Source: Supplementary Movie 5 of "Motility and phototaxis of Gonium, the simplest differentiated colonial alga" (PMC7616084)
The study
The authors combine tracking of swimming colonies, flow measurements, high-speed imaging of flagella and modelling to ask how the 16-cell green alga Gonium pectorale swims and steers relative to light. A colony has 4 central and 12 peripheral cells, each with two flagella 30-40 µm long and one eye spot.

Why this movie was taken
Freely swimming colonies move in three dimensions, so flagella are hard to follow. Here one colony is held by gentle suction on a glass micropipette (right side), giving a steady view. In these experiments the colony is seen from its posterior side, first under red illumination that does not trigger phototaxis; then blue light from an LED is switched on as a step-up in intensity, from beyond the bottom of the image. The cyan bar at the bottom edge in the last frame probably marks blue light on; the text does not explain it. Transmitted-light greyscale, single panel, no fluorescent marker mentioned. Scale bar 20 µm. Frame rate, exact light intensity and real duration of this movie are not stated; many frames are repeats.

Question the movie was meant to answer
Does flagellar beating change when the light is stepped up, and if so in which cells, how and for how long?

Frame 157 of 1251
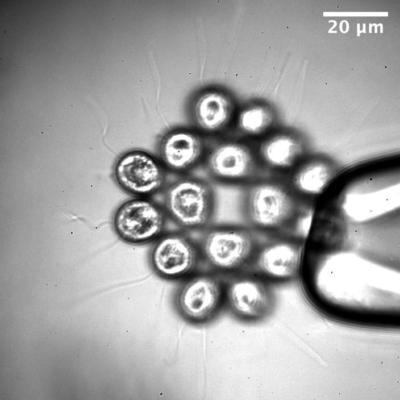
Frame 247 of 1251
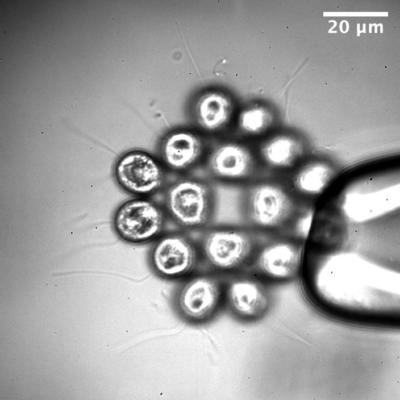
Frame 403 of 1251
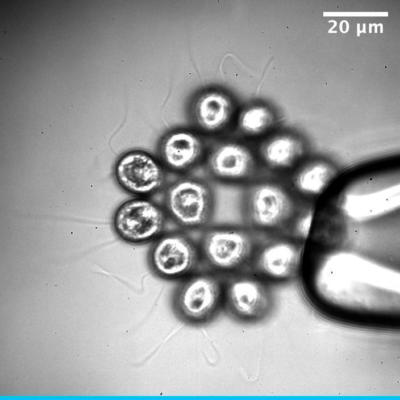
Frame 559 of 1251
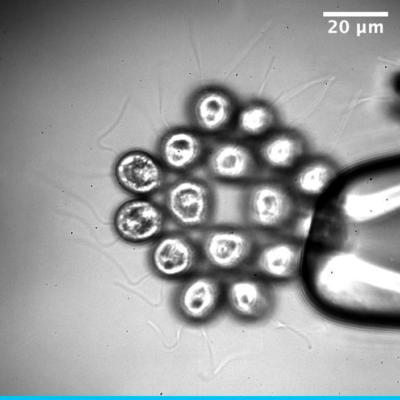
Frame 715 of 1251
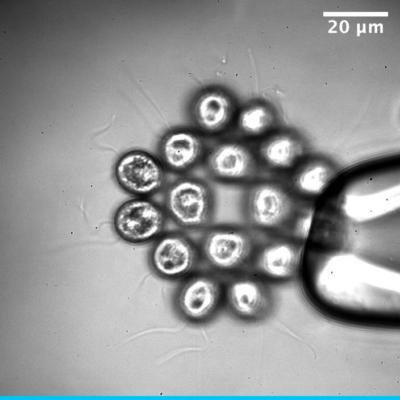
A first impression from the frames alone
The bottom cell's two flagella may fall into a roughly 2:1 rhythm after the light step. My notes record one flagellum hooking every 12-15 movie frames after the step, against 6-9 before, while its partner takes about 7.5. The slower interval is close to twice the partner's. It may therefore not be a simple slowing: the flagellum could be skipping alternate hooks, or be locked one stroke to two of its partner through the basal bodies or the shared fluid. The known alternative is unequal light sensitivity of the eyespot-near and eyespot-far flagella, as in Chlamydomonas, giving two unrelated rates. An optical alternative is that every second hook leaves the focal plane.

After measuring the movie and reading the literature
Uneven flagellar slowing, not a two-to-one rhythm
In one cell of one held Gonium colony, one flagellum slowed to about half its former rate when the light came on while the flagellum beside it slowed little, so their rates were near 2:1 for only about five strokes and then drifted back toward equal, with no sustained lock.

Tests that could not be made come first. Only every third frame was available, the eyespot was not located, and neither PIV movie resolved single flagella (0 of 2 scorable). The result is therefore one flagellar pair in one colony after one light step.

A peripheral Gonium cell carries two flagella. The first reader saw that after blue light came on, one flagellum of the bottom cell beat about half as often as its partner, and asked whether they were locked one stroke to two.

The slowing is real. Before the step the downward flagellum (D) and the left one (L) both repeat about every 7 movie frames. After it D takes about 14.5 and later about 13 frames, while L takes about 8 and then 7.5.

The ratio is not held at two. It is 1.93 in frames 340-420, 1.73 in 420-510, 1.38 in 510-560 and 1.19 in 560-715. Counted by eye from 325 to 508, 13 D strokes accompany 24 L strokes, where a lock needs 26. The phase L-2D drifts 2.2 cycles in 340-510, while split-region controls drift at most 0.47. The number of L strokes per D stroke follows how long D takes (r=0.88), as expected for a steady flagellum beside a variable one. Between hooks D makes one visible slow sweep, so neither a skipped nor an out-of-focus stroke is likely.

Some evidence points the other way. The first 5 of those 13 D strokes (325-403) do match 2:1 in number, 10.3 L strokes against 10, and phase is nearly flat there; the following 8 do not, 13.7 against 16. Independent simulated oscillators produced as long a run of steady phase in 40% of trials, so this is weak evidence of coupling. The phase-concentration test (R 0.21-0.35) excludes a lock only if hook timing is good to about one frame.

The source paper already reports the biology: both flagella slow, trans more, and Fig. 9(b) plots one lit cell whose two rates approach a ratio near 1.8 about one second after the step before recovering. Fig. 10 averages over flagella. I found no analysis of flagellar phase in it. In Chlamydomonas, unequal cis and trans flagella that slip are known.

Seen: unequal slowing, with a ratio passing through two. Inferred: unequal light responses of a cis and a trans flagellum. Untested: the cause. What is left as new is only that this pair shows no sustained 2:1 lock.

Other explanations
1. Sustained 2:1 lock over 253-715: about 1%. Against: ratio sweep, drift, count.
2. Brief 2:1 lock of about five D strokes (325-403): about 5%. For: 10.3 against 10 strokes, near-flat phase; five successive D hooks at similar demodulated L phase. Against: independent oscillators gave as long a run in 40% of simulations (demodulated) and 97% (by eye); phase concentration of the 6 hooks by eye is only R=0.47.
3. Skipped alternate hooks: below 1%. Each D cycle looks like one slow sweep; two of every three file frames were not seen.
4. Every second hook leaving focus: below 1%. D stays visible through the cycle.
5. Sampling alias: unlikely for D (about five samples per cycle). L has about 2.5 samples per cycle; its 7.5-frame period rests on the order of poses, and could not be tested at full frame rate.
6. D and L belong to different cells: about 3%; base positions argue against. It would make 2:1 coupling through basal bodies impossible.

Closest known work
Nearest: PMC7616084 (source; passages and Figs 1, 2, 8, 9, 10 opened): same unequal drop and recovery in one lit cell; it does not analyse phase. Left as new: only the negative result that this pair shows no sustained 2:1 lock.
PMC3973360 (passages opened): Chlamydomonas cis and trans have different intrinsic rates, normally lock 1:1, and slip or drift; slip raises trans frequency by about 30%, and no light step appears in the passages read.
PMC7616094 (passages opened): adaptive, unequal cis/trans photoresponse in Chlamydomonas.
PMC11098555, PMC4113993 (openings only): flagellar coordination. One search for n:m locking of flagella found none.

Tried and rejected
Per-frame PCA or spectral phase: too noisy. Whole-colony and PIV frequency maps: swamped by cell-body signal. First proximal/distal L control wandered 1.9 cycles over 256-800 because each half used its own frequency ridge; with a shared ridge the split controls drift at most 0.32 cycle for L, but 2D still reaches 1.05 in 510-560 with the lightest smoothing, so I do not lean on phase there. A first run of this check printed nothing. Reopening the main movie at finer stride was refused.

